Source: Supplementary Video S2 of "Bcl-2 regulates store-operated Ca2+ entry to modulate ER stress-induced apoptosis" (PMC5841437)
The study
The authors overexpress wild-type Bcl-2, a Bcl-2 mutant (three amino acids, WGR 144-146, changed to AAA in the α5-helix of the BH1 domain) or a control vector in MDCK dog kidney cells, and test how Bcl-2 affects calcium levels and cell death under ER stress.

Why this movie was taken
It follows cytosolic calcium in mutant-overexpressing MDCK cells before and after thapsigargin (TG), an inhibitor of the SERCA pump that moves calcium into the ER. Cells express cameleon, a FRET calcium indicator. ECFP is excited at 440 nm, and each frame is the EYFP/ECFP emission ratio in pseudocolour, a measure of cytosolic calcium (the ratio rises with calcium). No colour key is given for the movie. Confocal time-lapse in 2 mM calcium buffer; according to the figure legend, one frame every 1.5 s for 140 frames (about 3.5 min), with TG added at 30 s (about frame 21). Single panel, no printed clock; scale not stated.

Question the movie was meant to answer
Does cytosolic calcium in the mutant-expressing cells change after TG is added, and if so when, how much and for how long?

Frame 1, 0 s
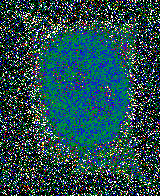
The system is a pair of closely apposed MDCK kidney epithelial cells, both filled with cameleon and overexpressing mutant Bcl-2. The ratio alone makes them look like one body, but the companion recording of the two channels shows two round, indicator-poor nuclei with a thin dark seam between them, almost certainly the two cells' facing membranes. Such cells normally hold cytosolic calcium near 100 nM, while SERCA pumps load the ER to a far higher level and so balance a steady passive leak back out. Plasma-membrane pumps remove calcium that escapes or enters from the medium. Bcl-2 resides on ER and mitochondrial membranes, and in other cells it has been linked to ER leak and IP3 receptors. The WGR-to-AAA change covers two BH1 residues whose loss disrupts Bax binding; in other work that two-residue change did not explain Bcl-2's inhibition of IP3 receptors (PMC5342447). Thapsigargin, due at about 30 s, will block SERCA and leave the leak unopposed. A cytosolic rise would then report how much calcium the ER holds and how fast it leaks, plus any store-operated entry from the 2 mM calcium outside.

For now both cells appear to be at rest. Cameleon's calmodulin is probably largely calcium-free: ECFP emission exceeds EYFP, and the ratio is nearly even across the pair, with no local hotspot or wave. The speckle at the thin spread margins and over the nuclei is ratio noise where there is little indicator, not high calcium.

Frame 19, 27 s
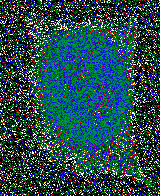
Both mutant-expressing cells hold their cytosolic calcium steady through the whole pre-drug period. The cameleon ratio varies by only about 1% around its starting level from 0 to 27 s, with no spontaneous spike or wave in either cell, and the pair keeps its shape. In confluent MDCK sheets, neighbouring cells have been seen to fire asynchronous calcium transients (PMC13244296); neither cell does so here.

This fits a steady state in which SERCA uptake and plasma-membrane extrusion match ER leak and entry from the medium. A flat level shows only that these fluxes balance, not that they are small: a leaky ER with fast pumping would look the same. Nor does it tell how full the store is, so any effect of the mutant on leak or loading remains hidden until SERCA is blocked. Brief, very local release events could also be lost in the noise. With thapsigargin due about 3 s from now, this stable baseline means a later sustained rise could not easily be put down to ongoing oscillations.

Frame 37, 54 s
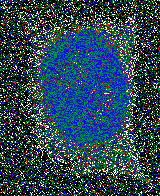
Cytosolic calcium in both mutant-expressing cells begins a small rise. The cameleon ratio leaves baseline at about 45-48 s, some 15-18 s after thapsigargin's scheduled addition, and by 54 s stands about 15% above it in both. The direction is upward: in the companion channel recording ECFP dims while EYFP brightens slightly, as expected when calcium-bound cameleon transfers more energy, and not as a focus shift or bleaching would do.

The likely cause is SERCA block, leaving ER leak unopposed. The lag probably combines drug mixing, membrane crossing and pump binding with gradual accumulation against cytosolic buffers and plasma-membrane pumps. The ratio shifts across most of each cell body with no visible wavefront, which fits leak from a widespread ER better than a propagating release wave. Two neighbours starting within a few seconds of each other fits a shared drug arrival. Store-operated entry may contribute later, but cannot be separated here. The change is still modest, so persistence will be the test.

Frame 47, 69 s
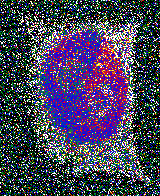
Cytosolic calcium is now clearly climbing, and the two cells part company. From about 57 s one cell leads: its cameleon ratio reaches about 1.4 times rest at 60 s and 2.0 times at 69 s, while its neighbour follows at about 1.3 and 1.7 times. The step between them is sharp, lies exactly on the dark seam between the cells, and does not move over these seconds. Diffusion would blur such an edge within one continuous cytoplasm, so the lead belongs to a separate cell rather than to one flank of a shared cell.

With SERCA presumably blocked, ER leak is probably outrunning plasma-membrane extrusion and cytosolic buffering in both. The leading cell may have a leakier or fuller ER, weaker buffering or extrusion, or simply earlier drug. Within it the rise is also uneven: its tapered end is ahead by 69 s and its broad end lags. That local lead could come from denser ER, earlier drug arrival, IP3-receptor release or early store-operated entry. A typical regenerative wave would probably cross the cell within a second or two, so this slow build-up fits leak better, without excluding local amplification. The mutant therefore does not abolish the response in either cell; whether it changes its size needs the other cell lines.

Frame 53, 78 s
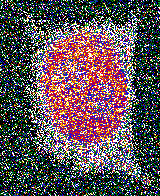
The lagging cell now catches up with its neighbour and overtakes it. The leading cell climbs fastest at about 69 s; the lagging one steepens after it, climbs fastest at about 73-74 s and roughly one and a half times as steeply, and draws level at about 74 s. By 78 s it stands near 2.9 times rest, against about 2.6 times in the cell that led, whose broad end is furthest behind. The same end of the pair is ahead inside both cells, by a few seconds.

Smooth ER leak after SERCA block need not speed up this way. The late steepening makes calcium-induced release through IP3 receptors more plausible than my 69 s note allowed, with blocked SERCA no longer restraining its spread. Store-operated entry, or cameleon's cooperative calcium binding exaggerating a smooth rise, could also contribute. Calcium passing from the first cell through junctions is a weaker explanation: at 69-72 s the second cell's outer edge, away from the seam, is higher than its side next to the neighbour. Drug reaching one end of the pair first could explain the shared order. Scattered extreme pixels probably reflect dimmer ECFP making the ratio noisier, not local calcium sparks.

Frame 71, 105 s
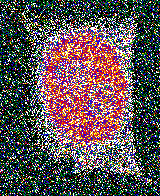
Both mutant-expressing cells pass a shallow calcium peak and settle at a sustained high level. The cell that rose later peaks first and higher, at about 3.1 times its resting cameleon ratio near 84 s; its neighbour tops out near 2.9 times at about 88 s. By 105 s they have eased to about 2.8 times rest, mostly in the higher one. The easing is small but larger than the flicker, and ECFP recovers slightly while EYFP falls, as expected if some calcium leaves the indicator, though EYFP bleaching would look similar.

With SERCA presumably blocked, the cells cannot refill their ER, so clearance falls mainly to plasma-membrane pumps and exchangers, perhaps helped by mitochondria. A brief overshoot fits release that briefly outruns extrusion, then weakens as the store drains or as pumping is stimulated. The level that remains suggests that supply and removal now nearly match. Continuing ER leak could provide the supply, as could store-operated entry, which in HEK-293 cells enlarges the thapsigargin response and gives long plateaus when calcium is outside (PMC10083721); only calcium-free medium would separate them here. The averaged signal sits well inside the display and detector range, so only saturation of cameleon itself could still hide changes near the top.

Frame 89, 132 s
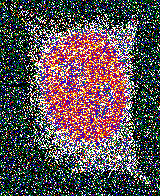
Both mutant-expressing cells hold their high cytosolic calcium, with no visible recovery or second rise. Averaged over each cell, the cameleon ratio stays at about 2.75-2.85 times rest from 105 to 132 s, and the easing that followed the peak has nearly stopped. The cell that led and the one that lagged are now almost alike. The high level has lasted about 50 s.

With SERCA presumably still blocked, the store should be draining and its leak weakening, while plasma-membrane pumps keep exporting calcium. A steady level therefore probably relies increasingly on store-operated entry from the 2 mM calcium outside, opened by STIM proteins sensing the emptied ER. Duration alone does not prove this: in HEK-293 cells without outside calcium, a thapsigargin transient still took 350-550 s to return to baseline (PMC10083721), so a store draining slowly against weak extrusion would look the same. Near-saturated indicator could also flatten a slow decline. The cells show no blebbing or abrupt rounding under the sustained load so far.

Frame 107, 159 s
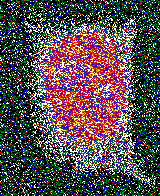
Both mutant-expressing cells keep their cytosolic calcium high, with no second rise or oscillation. The cameleon ratio changes little from 132 to 159 s: one cell stays near 2.7 times rest and the other slips by about 3% to about 2.8 times. The high level has now lasted nearly 80 s, well over twice as long as the climb from about 46 to 80 s.

Continuing calcium entry, probably store-operated, remains the likeliest support for this level, with plasma-membrane extrusion roughly matching it. That is a guess, because a slowly draining ER can also keep calcium up for minutes and MDCK extrusion may simply be slow. The slight slip could be extrusion gaining ground, or cameleon bleaching. The absence of oscillations fits sustained SERCA block, since repeated release spikes usually need the store to refill. The rounded cell bodies look a few percent smaller at this plane, as if drawing in slightly; an upward focus drift in dome-shaped cells would give the same result. Any ER-stress-driven death would normally take hours and could not be judged here.

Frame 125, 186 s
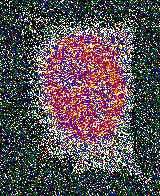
Neither mutant-expressing cell brings its cytosolic calcium back down, more than two and a half minutes after thapsigargin's scheduled addition. From 159 to 186 s the cameleon ratio edges down by only a few percent, to about 2.7 times rest in both cells, and the high level has now lasted just over 100 s.

This extends the earlier picture without adding a new event: supply and removal still nearly match, most simply by continuing entry against plasma-membrane extrusion. The tiny decline could be extrusion slowly gaining ground, or cameleon bleaching. The two cells have converged on the same relative level although one led and the other peaked higher. Their difference therefore probably lay in when and how fast calcium was released, not in the balance they later reached. The bodies continue to look slightly smaller at this plane, which may be gentle drawing-in or focus drift. Whether the mutant contributes to this persistence cannot be judged without the wild-type and vector controls.

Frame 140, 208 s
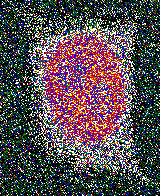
Both mutant-expressing cells end the recording with their cytosolic calcium still high. From 186 to 208 s the cameleon ratio stays near 2.7 times rest in each, with no second rise and at most a slight further decline. Both cells remain intact, although their bodies now measure roughly a tenth smaller at this plane than at the start, through slight drawing-in or focus drift.

In answer to the movie's question, calcium does change after thapsigargin: it begins to rise about 15-18 s after the scheduled addition, climbs over roughly 35 s to about 2.9 and 3.1 times the resting ratio in the two cells, eases slightly, then stays up to the end. Only some 10-20% of the rise is lost by then, and part of that loss may be bleaching. The ratio is not a calibrated concentration. ER leak after SERCA block probably started the rise, perhaps with IP3-receptor release steepening it, and store-operated entry probably helps hold it. The mutant therefore leaves both cells with calcium they can mobilise. Whether wild-type Bcl-2 would blunt this response, and whether the WGR change removes that effect, needs the matched wild-type and vector cells.

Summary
A resting MDCK cell keeps cytosolic calcium low by balancing ER leak and entry against SERCA uptake and plasma-membrane extrusion. The movie shows two closely apposed mutant-expressing cells, not one: the companion recording of the two channels reveals two nuclei and a seam between them. Both held a steady cameleon ratio until about 45 s, 15 s beyond thapsigargin's scheduled addition. A small rise then appeared in both, about 15% by 54 s. One cell led from about 57 s, reaching twice its resting ratio at 69 s. Its neighbour steepened at 72-75 s, overtook it at about 74 s and peaked near 3.1 times rest at 84 s, against 2.9 times at about 88 s in the first. Both eased slightly and stayed near 2.7-2.8 times rest to the end at 208 s, without oscillation or a return toward baseline.

ER leak unmasked by SERCA block probably started the rise. IP3-receptor release may have steepened it within each cell, and store-operated entry from the 2 mM calcium medium probably helped sustain it. The movie measures only cytosolic calcium, so it identifies none of these fluxes directly.

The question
Yes: cytosolic calcium rises after thapsigargin in both mutant-expressing cells. ECFP falls as EYFP rises, so this is a true energy-transfer change. The timing is clear: a stable baseline to about 45 s, onset at 45-48 s (15-18 s after scheduled addition), and a climb largely complete by about 80 s, peaking at 84-88 s. The size is known as a ratio, about 2.9 and 3.1 times rest after background correction, but without calibration this gives no concentration. Duration is only a lower limit: about 80-90% of the rise remains when recording ends, some two minutes after the peak. Two touching cells, without a vehicle addition, cannot establish what is typical or what the mutation changes.

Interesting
First, the two neighbours rose out of step, with a sharp, stationary ratio step at their seam for over 10 s. The second cell's steep phase was ahead at its outer edge, which argues against calcium simply crossing from the first. The cells may differ in leak, store or buffering, while drug arriving from one end could explain why the same end led in both. I am confident of two cells and of the order, not of the cause. Faster imaging with IP3-receptor block, a junction blocker, and drug delivered from different sides would separate these.

Second, calcium overshot only slightly and then stayed high. Entry may nearly match extrusion, or the store may drain slowly: in HEK-293 cells without outside calcium a thapsigargin transient took 350-550 s to decay (PMC10083721), so this recording is too short to decide. I am confident that no large fall occurred; the slow late decline may partly be bleaching, and near-saturated cameleon could hide more. Calcium-free medium, an Orai blocker, an ER calcium sensor and a lower-affinity indicator would test this.

Third, the ratio over the two nuclei eased more than in the cytosol, from about 2.7-2.85 to about 2.3 times rest. Nuclear calcium may have declined further, but indicator is sparse there and light from cytosol above or below mixes in, so confidence is low. A nucleus-targeted cameleon and thinner optical sections would settle it.

